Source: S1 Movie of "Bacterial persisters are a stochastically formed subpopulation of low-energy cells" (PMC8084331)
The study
The authors ask what lets a few Escherichia coli cells in a genetically uniform population tolerate antibiotics, using single-cell reporters, cell sorting and microfluidics.

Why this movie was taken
To follow single cells before, during and after ampicillin in a mother machine, where bacteria sit in narrow dead-end trenches beside a media channel. The "mother cell" is the one at the dead end, which is not labelled in the frames. MG1655-SB1 cells carry the ATP sensor iATPSnFr1.0; colour shows its 488ex/405ex ratio (bar 0.3 to 1.8; blue low, through green and yellow to red and white high), a relative measure of ATP. Each of the two panels is a kymograph of one trench: successive images, 30 min apart, are added left to right. Arrows below mark what flows: the 48 h stationary-phase culture used for loading (black, 1 h), fresh EZRDM medium (grey, 1 h), medium with ampicillin 50 µg/mL (red, 5 h), fresh medium again (grey). Time-lapse epifluorescence, 37°C; no scale bar or clock.

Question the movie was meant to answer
How do the ATP signal, growth and fate of cells in each trench change over the treatment, and do the two trenches differ?

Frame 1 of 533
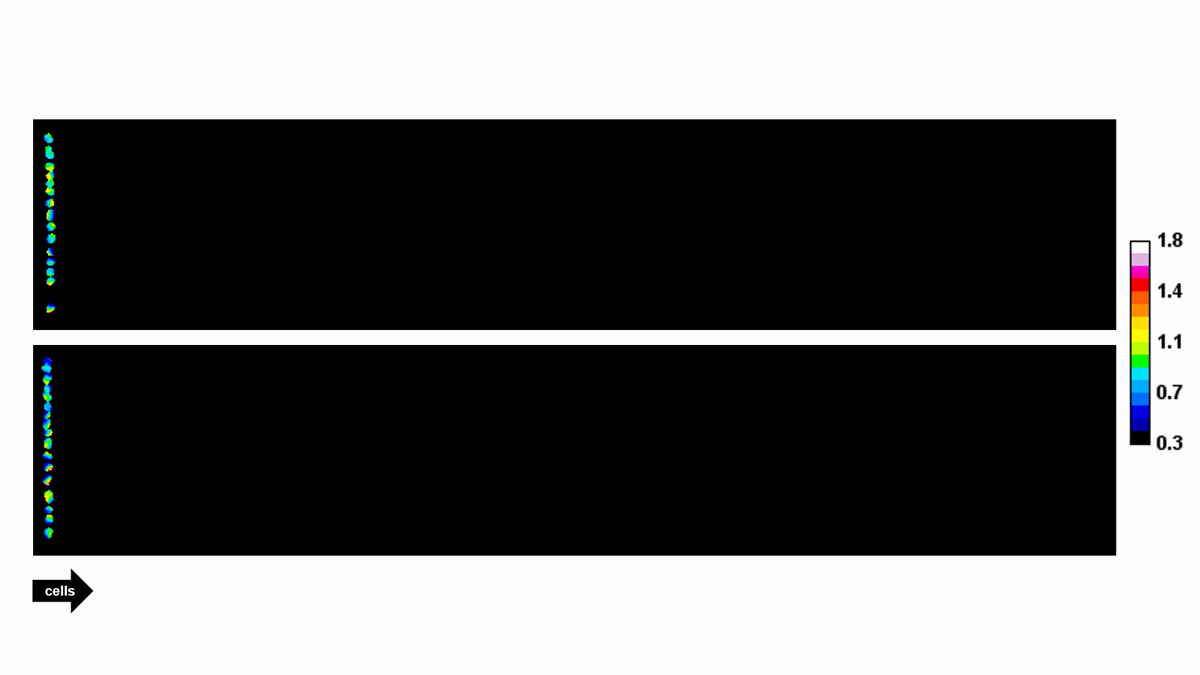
These *E. coli* are still in their loading state: starved, small and not visibly growing, with ATP that is mostly low but uneven from cell to cell. Each trench holds a single file of roughly fifteen short, nearly round cells, as expected after 48 h in stationary phase, when *E. coli* typically divides down in size and slows its metabolism. The iATPSnFr1.0 ratio of most cells lies between about 0.6 and 0.9, averaging near 0.8 in both files, with only a few cells near 1.0. The trenches span a similar range, so nothing clearly sets them apart yet. Patchy values within such small cells are probably noise or slight misalignment of the two excitation images, not ATP compartments.

The sensor couples an ATP-binding domain to a GFP variant. ATP binding raises its 488-excited emission, while its peak near 400 nm is almost independent of ATP, so the ratio corrects for sensor amount; acid pH also dims the 488 signal (PMC6372613). Nutrients diffuse in from the channel; once cells grow, they push siblings out of the open end while the mother cell stays.

Fresh medium should wake these cells before ampicillin arrives. Ampicillin blocks the penicillin-binding proteins that cross-link peptidoglycan, and it mainly lyses cells that are building wall. The experiment therefore asks whether cells with low ATP, probably slow to resume growth, survive where energized siblings die.

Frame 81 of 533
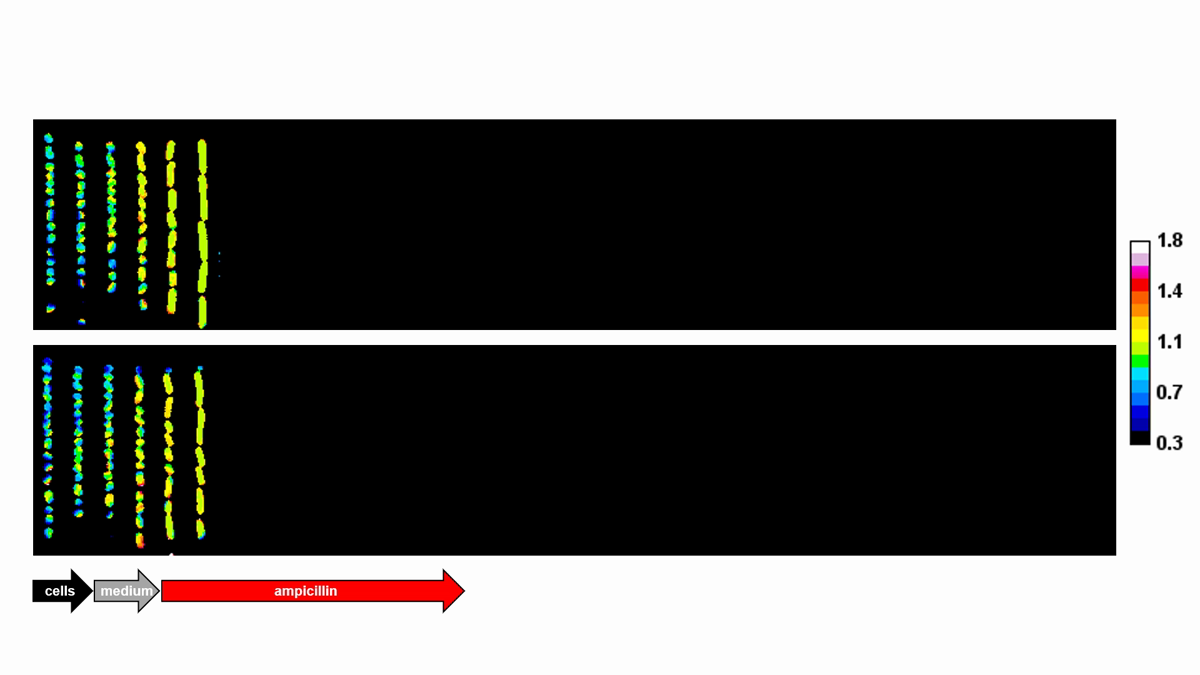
Fresh medium wakes nearly all the cells: they re-energize first and then grow. In the first image in medium the ratio rises only slightly and patchily, to a file average of about 0.9. By the second, most cells reach about 1.0 to 1.2, probably because amino acids and sugar restart respiration and ATP synthesis, while they have barely lengthened. The ratio then settles near 1.0 and evens out. That settling is too small to show that biosynthesis is spending ATP, and larger, brighter cells also give a less noisy ratio.

Growth continues into ampicillin. Over its first two images the round cells become long rods, and fewer fit in each trench, presumably because elongation pushes siblings out of the open end. No clear lysis is visible in these columns. Wall growth probably continues briefly before cross-linking damage becomes lethal.

The trenches now differ at the dead end. In the first, the mother cell elongates with the others; in the second, it stays tiny and low, averaging about 0.5 to 0.7, beside neighbours near 1.0 to 1.1. Its apparent shrinkage as they brighten is probably a segmentation effect. It probably remains dormant and so is a candidate survivor, but a dead cell would look similar until it regrows.

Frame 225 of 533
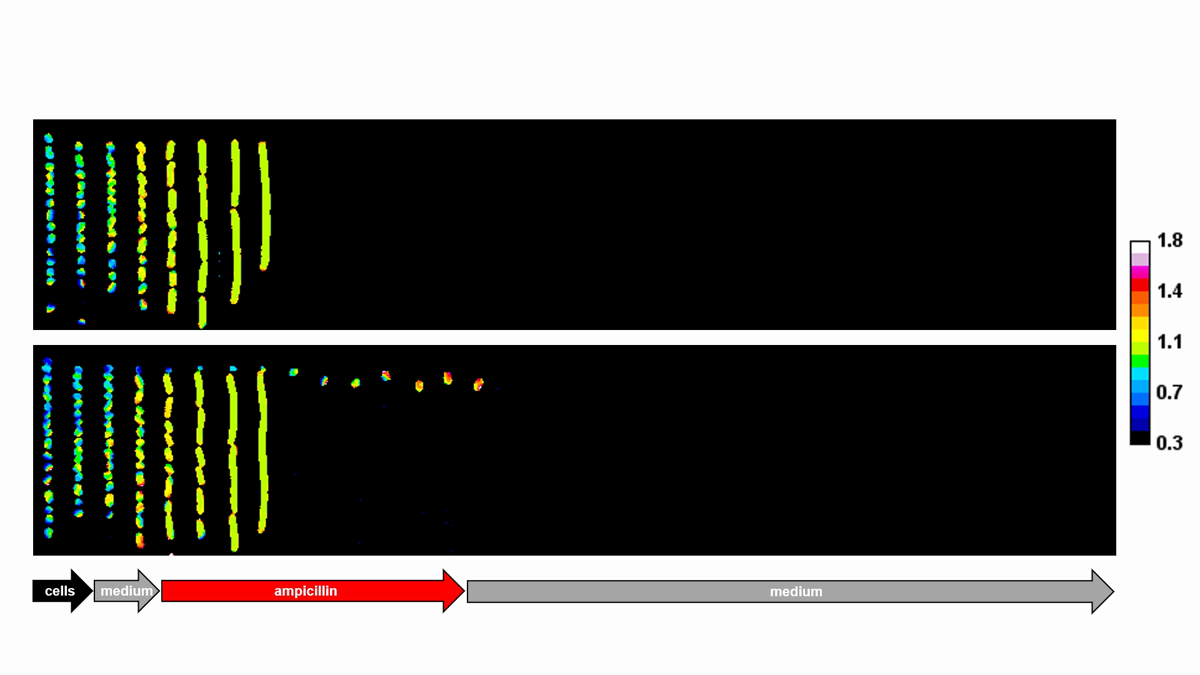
Ampicillin now kills the growing cells, sparing one small mother cell. In both trenches awakened cells lengthen into filaments, until one spans nearly the whole file in the second trench and about two thirds of the first, probably because the drug blocks septation by PBP3 while elongation continues. A neighbouring filament leaves the first trench one image earlier, either pushed out or lysed. The ratio holds near 1.0 up to the last image before the filaments vanish. Between the fourth and fifth images in drug, roughly 1.5 to 2 h into exposure, their sensor signal is lost. The likely cause is lysis through a weakened wall that spills the cytoplasm, though 30 min sampling misses the burst itself and any brief ATP fall.

The first trench is left empty. In the second, the mother cell stays intact, presumably because it builds little wall. Its average ratio climbs nearly steadily, from about 0.8 beside its filamenting siblings, through their level near 1.0 about 3 h into drug, to about 1.3 by the first image in fresh medium. Over the last 2 h or so of drug its body also lengthens by about a third. It therefore appears to re-energize and begin very slow growth in ampicillin, but the change is tiny, a brightening sensor could widen its outline, and survival still awaits faster regrowth.

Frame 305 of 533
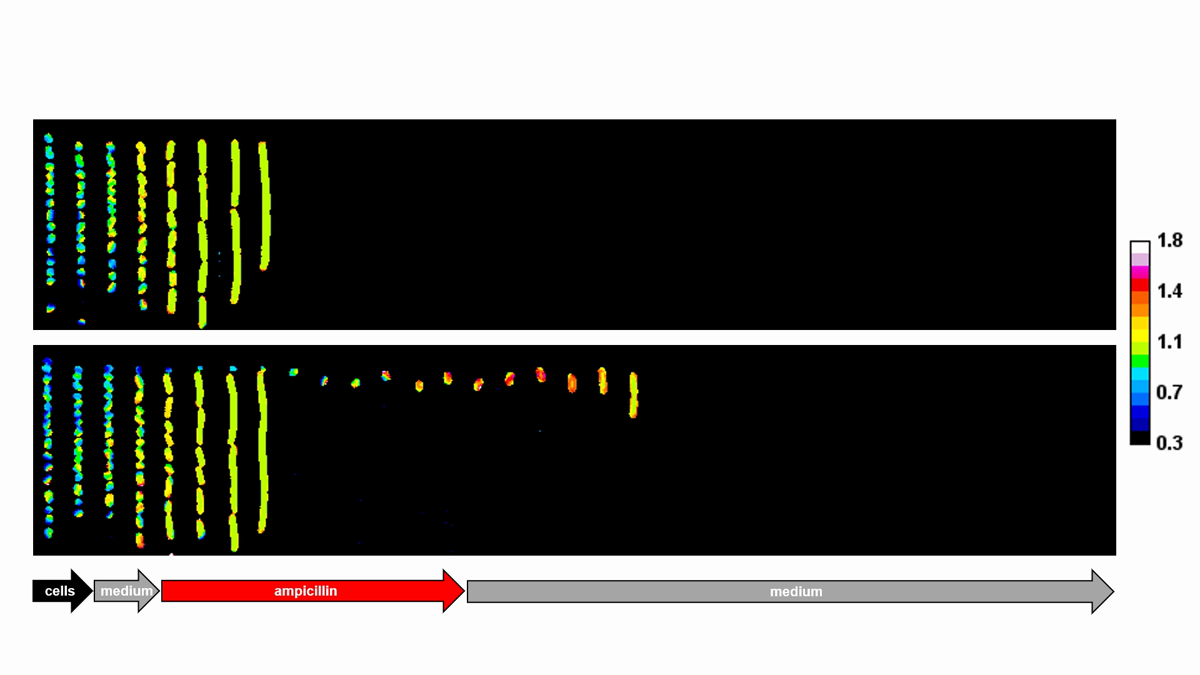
The surviving mother cell in the second trench now grows in earnest, showing that it was dormant, not dead, and so tolerated ampicillin. It lengthens slowly over the first images in fresh medium, continuing the slight enlargement seen late in drug, then speeds up: in the last 30 min it grows by about 70%. A slight waist near its middle may be an early division site, but no separate daughter is evident. In other work, most ampicillin survivors from stationary-phase samples were likewise cells not growing before the drug (PMC12074638).

Its average ratio peaks near 1.4 about 1 h after washout, while it is still short, then falls to about 1.15 as elongation accelerates. Its siblings barely overshot on waking: at a similar size they averaged about 1.1, so small size alone does not explain the higher peak. Probably ATP production recovers ahead of demand, then protein and wall synthesis consume more of it, though a pH shift or weak sensor signal could also raise the ratio. The smooth continuation of the rise in drug makes it look more like real re-energizing, suggesting that lethality depended on how fast wall was built, not on ATP itself.

The first trench remains empty, with no survivor to regrow. One cell links low early ATP to survival but cannot prove cause.

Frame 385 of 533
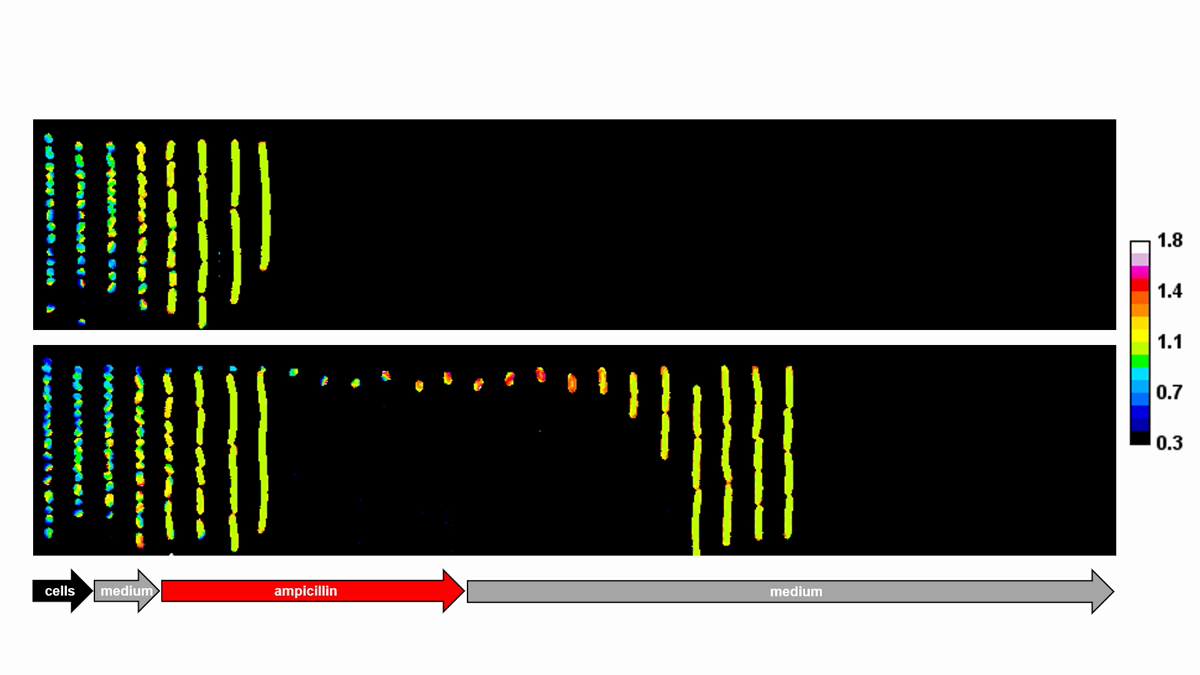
The surviving mother cell has founded a growing lineage, so it kept not only viability but also the capacity for repeated division. Within 30 min its length doubles to two equal halves joined at a sharp constriction, supporting the division site suspected earlier. In the next image the file nearly doubles again and reaches the trench opening; its innermost cell then sits away from the dead end, and is back there 30 min later, so the cells can slide as a file. It stays nearly full for three more images with shifting cell boundaries, presumably because growth pushes surplus progeny into the channel.

These cells are rods of a few per file, unlike the drug-treated filaments, so septation is working again, probably with fresh or unblocked PBP3 once ampicillin washed out.

The ratio settles near 1.0 throughout the lineage, matching the siblings that lysed; higher values at poles and constrictions are probably edge noise. The early low-ATP state was therefore temporary, which fits phenotypic tolerance better than a resistance mutation, though only re-exposure to ampicillin would test this. The first trench remains empty.

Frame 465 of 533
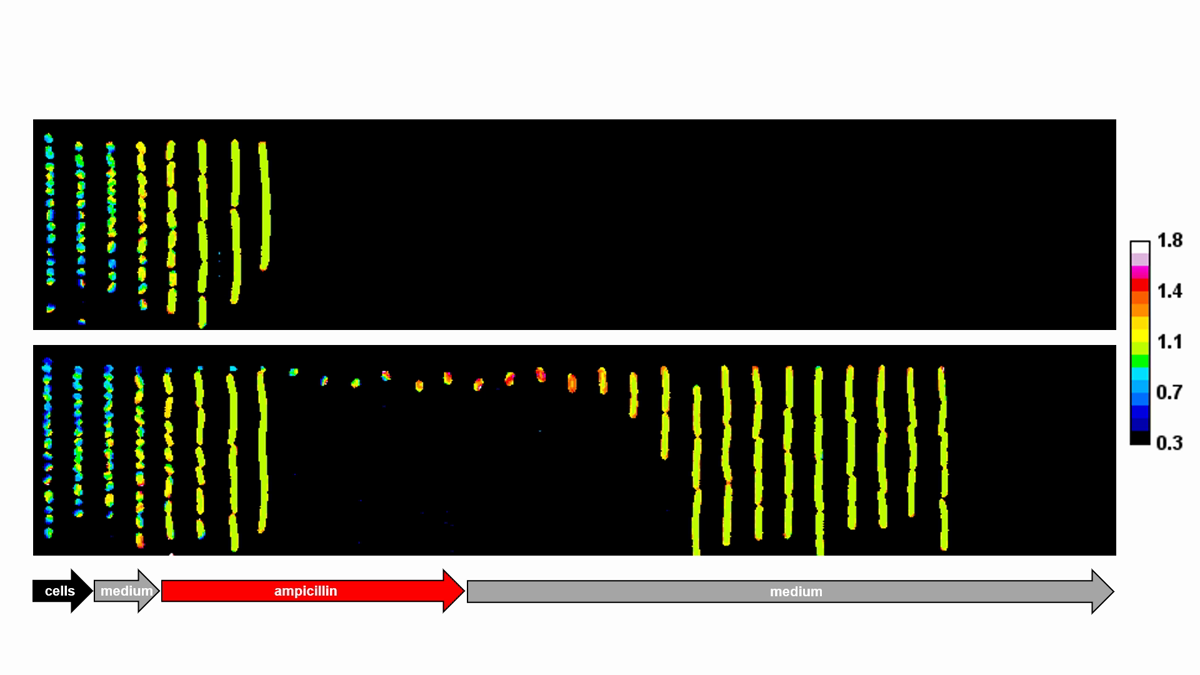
The survivor's lineage has reached a steady state in which growth is balanced by loss of cells from the trench. Over five more images (2.5 h) the file stays at a few rods, and its cell boundaries fall in different places each time. The file reaches the opening, shortens for three images, then lengthens again, probably because progeny at the open end are swept into the channel in batches while the cells behind them keep growing and dividing. The slightly thinner rods in the last two images may reflect focus or thresholding.

The ratio stays near 1.0, so relative ATP is held steady, presumably with supply matching the cost of growth. No small, low-ratio cell reappears, which suggests that the tolerant state was carried over from stationary phase rather than continually regenerated, although a few cells could easily miss a rare switch. The first trench shows no regrowth after about 7.5 h in fresh medium, so it probably holds no viable cells.

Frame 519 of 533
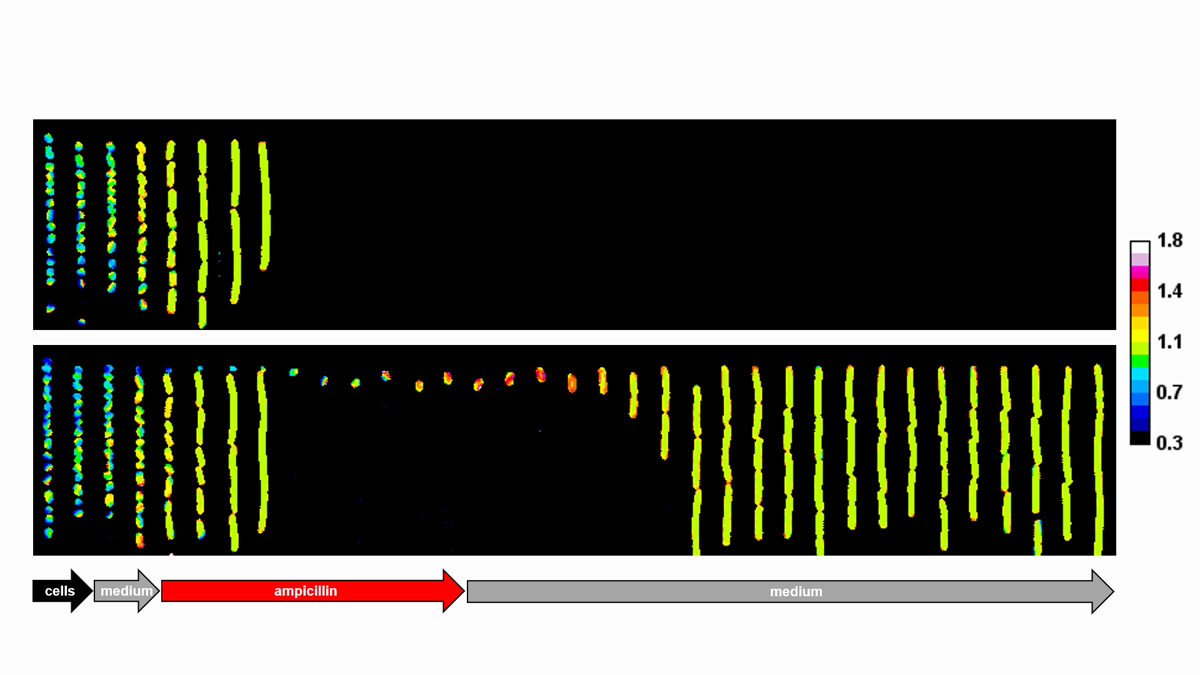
The survivor's lineage keeps growing and shedding cells through the last 2.5 h, and one image now supports the washout suspected earlier. In the third new image, a rod at the trench opening is separated from the file by a clear gap; 30 min later the file ends short of the opening, so that rod has probably been swept into the channel. The remaining cells refill the trench by the next image. Boundaries are harder to see in the last two files, so the cells may be longer or simply poorly resolved.

The ratio stays near 1.0. Lower values along one side of the departing rod are probably edge misregistration, because ATP diffuses across a cell in milliseconds.

The first trench is still empty about 10 h after ampicillin. The trenches thus differed by one cell that stayed small and low in ATP while its siblings woke, and whose progeny now look ordinary. This links delayed waking to survival, but cannot separate low ATP from lack of growth as the cause.

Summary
Starved *E. coli* re-energize and regrow in fresh medium, and that regrowth exposes them to ampicillin. At loading (0 to 1 h) the cells were small, with mostly low, patchy iATPSnFr1.0 ratios averaging near 0.8. About 0.5 h into fresh medium (about 1.5 h), nearly all rose to about 1.0 to 1.2. In drug (about 2 to 7 h) they elongated into filaments near 1.0, probably because division failed while side-wall synthesis continued. The last filaments' signal vanished in both trenches about 1.5 to 2 h into exposure, most likely by lysis.

One mother cell, in the second trench, stayed tiny and averaged about 0.5 to 0.8 while its siblings grew. It persisted through the drug. Its ratio climbed past its siblings' level about 3 h into exposure, reached about 1.3 at washout and peaked near 1.4 an hour later; its body lengthened by about a third late in drug. It then grew faster, reached a two-cell file about 3 h after washout, and had filled the trench 30 min later. Its lineage settled near 1.0 to the end, about 10 h after ampicillin, while the first trench stayed empty.

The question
The movie clearly answers how ATP signal, growth and fate unfold in these two trenches. Awakened cells were energized, filamented and disappeared; the one mother cell that stayed small and low as they woke survived and regrew (frames 225, 305 and 465). The trenches do differ: the second recovered, whereas the first was still empty at frame 519. Before medium, however, low ratios were common in both (frame 1), so the distinguishing feature is remaining low and small after siblings woke.

The movie only partly explains tolerance. There is one survivor, its ratio is noisy, low ATP and lack of growth coincide early, and 30 min sampling misses the lysis itself.

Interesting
1. The survivor's ratio exceeded that of its dead siblings for about 1.5 h before ampicillin ended, while its body enlarged very slowly. A cell may therefore be energized, and even starting to grow, yet tolerant, with the rate of wall growth setting lethality. Confidence is low to moderate: one tiny cell whose outline depends on sensor brightness. Test with a fluorescent D-amino acid label, faster imaging and an ATP-insensitive sensor.

2. The survivor overshot to about 1.4 before fast growth and then fell to 1.0, whereas waking siblings of similar size reached only about 1.1. In the survivor, ATP supply may have recovered hours ahead of biosynthetic demand. Confidence is low to moderate, since weak signal can bias the ratio and the sensor is sensitive to pH (PMC6372613). Test with a ribosome reporter, a pH sensor and many cells.

3. The first trench's mother cell nearly doubled in length every 30 min in drug, near 1.0 until it vanished. Death may be abrupt mechanical failure without gradual energy loss. Confidence is moderate for growth, low for mechanism. Test with second-scale imaging, a membrane-permeability dye and osmotic protection.

